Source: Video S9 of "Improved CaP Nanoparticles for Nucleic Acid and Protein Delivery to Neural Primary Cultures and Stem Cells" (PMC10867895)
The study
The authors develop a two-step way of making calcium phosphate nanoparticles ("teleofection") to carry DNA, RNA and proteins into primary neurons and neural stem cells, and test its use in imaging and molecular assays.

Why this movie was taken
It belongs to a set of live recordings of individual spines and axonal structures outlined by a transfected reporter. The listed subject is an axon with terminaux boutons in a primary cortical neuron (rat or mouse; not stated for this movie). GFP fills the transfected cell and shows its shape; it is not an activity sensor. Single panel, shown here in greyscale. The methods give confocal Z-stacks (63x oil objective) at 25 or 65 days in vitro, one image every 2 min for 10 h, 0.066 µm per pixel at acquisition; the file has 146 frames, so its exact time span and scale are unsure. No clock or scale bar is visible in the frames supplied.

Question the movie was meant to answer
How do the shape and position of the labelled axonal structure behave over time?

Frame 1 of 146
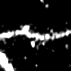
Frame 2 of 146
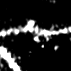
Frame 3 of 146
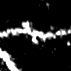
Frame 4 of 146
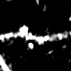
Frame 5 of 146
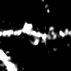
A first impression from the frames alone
The recurrent 'protrusion site' may be a thin, beaded neurite crossing the axon. Seen: the fine process opposite the smaller head has company that the notes left unexplained. On the outgrowth side, spots or short streaks often line up in a string leading away from the axon (frames 42, 50, 57, 71, 79, 82, 83, 96, 104, 108, 112). On the bouton side an isolated spot recurs past the smaller head for most of the movie (for example frames 9, 13, 17, 30, 34, 38, 46, 71, 79, 121). By eye it keeps a similar offset from the outgrowth through the field drift, unlike random noise. The spots, fine process and far spot lie roughly along one steep path. At frame 9 an oblique segment crosses the shaft line between a knob and the far spot, and at frame 54 a thin strand stands in a gap of the shaft. Known: very thin axons in a cytoplasmic fill can show only their varicosities when contrast is harsh. Inference: a second GFP-filled thin neurite, or a collateral of this axon, may cross here. The fine process, and perhaps part of the smaller head, would then be overlap or a contact and not a filopodium nucleation site. This competes with the actin-site idea in the summary.

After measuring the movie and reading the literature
Spots beside the axon are not one fibre
Bright spots on both sides of a labelled nerve branch stay in place for most of the movie, but the stretch between the upper spots and the branch is as empty as background, so they are unlikely to be one hidden fibre; whether the spot below is joined to the branch is unclear.

The first reader saw isolated spots above and below the axon near a fine outgrowth and proposed that they are beads of one thin neurite crossing the shaft. The published file is a clipped projection: depth and true intensity cannot be tested. I ran the registration and averaging that reader suggested.

The spots are real. The outgrowth, far spot and upper spot are lit in 92%, 84% and 73% of 146 frames, against a background median near 3%, and the far and upper spots follow the field jitter almost one to one.

The fibre is not seen on the outgrowth side. All eight time windows show separate dots. The gap between upper spot and outgrowth holds signal in 19 of 146 frames, no more than a typical empty box: 59% of 133 empty boxes hold as much or more. Only 1 of the 11 frames listed for a string has any signal there. The upper spot joined the outgrowth or shaft in 0 of 134 frames. Aligning on the spots themselves gives no line.

The same method finds real fibres. Thin axons in si_008 and si_009 look broken in single frames yet average to continuous lines. Copied into this gap, they occupy 140-145 of 146 frames, and 108-126 at a quarter of their brightness. Background speckle is similar in the three movies.

Some results go the other way. Immediately adjacent boxes are slightly emptier than the upper gap. More seriously, the narrow space between shaft and far spot holds signal in 57 of 146 frames, against 12-26 in side boxes, though the two are joined in only 5 of 144. Spill-over, a faint neck, or a short crossing process could do this. The outgrowth joins the shaft in 117 of 135 frames, but overlap would look the same. Control fibres also break under severe clipping, and axons can be pearled with very thin connectors (PMC11706780).

My reading is therefore narrow: one fibre through all the spots is unlikely, about 8%. A short process from outgrowth to far spot, about 15%, remains open. The simplest account is separate bodies beside the shaft, some perhaps heads with necks too thin to display. The lower head behaves this way (102 of 145 frames joined at low threshold, 48 of 141 at high), Figure S6D shows such heads, and detached-looking heads are documented (PMC9186112). Their identity is inferred. The paper does not discuss this site, and nothing here supports or refutes an actin nucleation site.

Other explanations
(1) One thin beaded neurite through all spots, about 8%. For: persistent spots on a roughly steep path; pearled cultured axons with connectors about 127 nm wide and 0.55 um long (PMC11706780), similar to the gap if 0.066 um per pixel applies; control fibres also break when clipped at about 100 or more of 255. Against: the empty upper gap, 0 of 134 joined, nothing past the far spot, bent path. (2) A short local process, outgrowth to far spot only, lying across the shaft, about 15%. For: signal in the lower gap (57 of 146 against 12-26), frames 9 and 54. Against: joined in 5 of 144; positions of outgrowth and far spot uncorrelated (r 0.01, 0.12), as are intensities (r 0.08). (3) Heads with undisplayed necks: good for the large lower head (joined to the shaft in 102 of 145 frames at threshold 10, 48 of 141 at 60); possible for the far spot, whose lower-gap signal could be its neck; weak for the upper spot. (4) Neighbouring boutons or debris: fits the upper spots; not testable. (5) Random noise, under 5%. (6) A local actin or filopodium site: not tested here.

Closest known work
Nearest: PMC9186112 (opened): spine heads in confocal data are often detached from the shaft because the neck is below resolution. Same: isolated heads beside a filled shaft. Differs: fixed dendritic spines, static. PMC6966497 (opened): terminaux boutons are lateral protrusions with only sometimes a resolved neck; same structure type, in vivo two-photon. PMC11706780 (opened): pearled axons with very thin connectors; supports the rival. PMC2696597 (opened): axonal filopodia emerge and retract; 3 DIV hippocampal neurons. PMC4019874 (opened): spine-neck super-resolution, background. Nothing of biological interest is left as new.

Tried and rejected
Eight time windows and averages aligned on each spot, in case the fibre drifted or moved apart from the shaft: no line. Raising the black level on control fibres: they break under severe clipping, so exclusion is not absolute. Injected fibres: would have been detected at a quarter brightness. Coupling: outgrowth with shaft bump r 0.34/0.35 in position; upper spot with outgrowth x r 0.42 and with lower head x r 0.49 but y near zero, which counts mildly for a shared structure but also fits field warp. Far spot and shaft bump intensities r 0.27, also mildly for a link. Registration is rigid and weaker in the last 20 or so frames; the gaps were rechecked on frames 1-120. A formal chance-alignment test of the spots was not run.

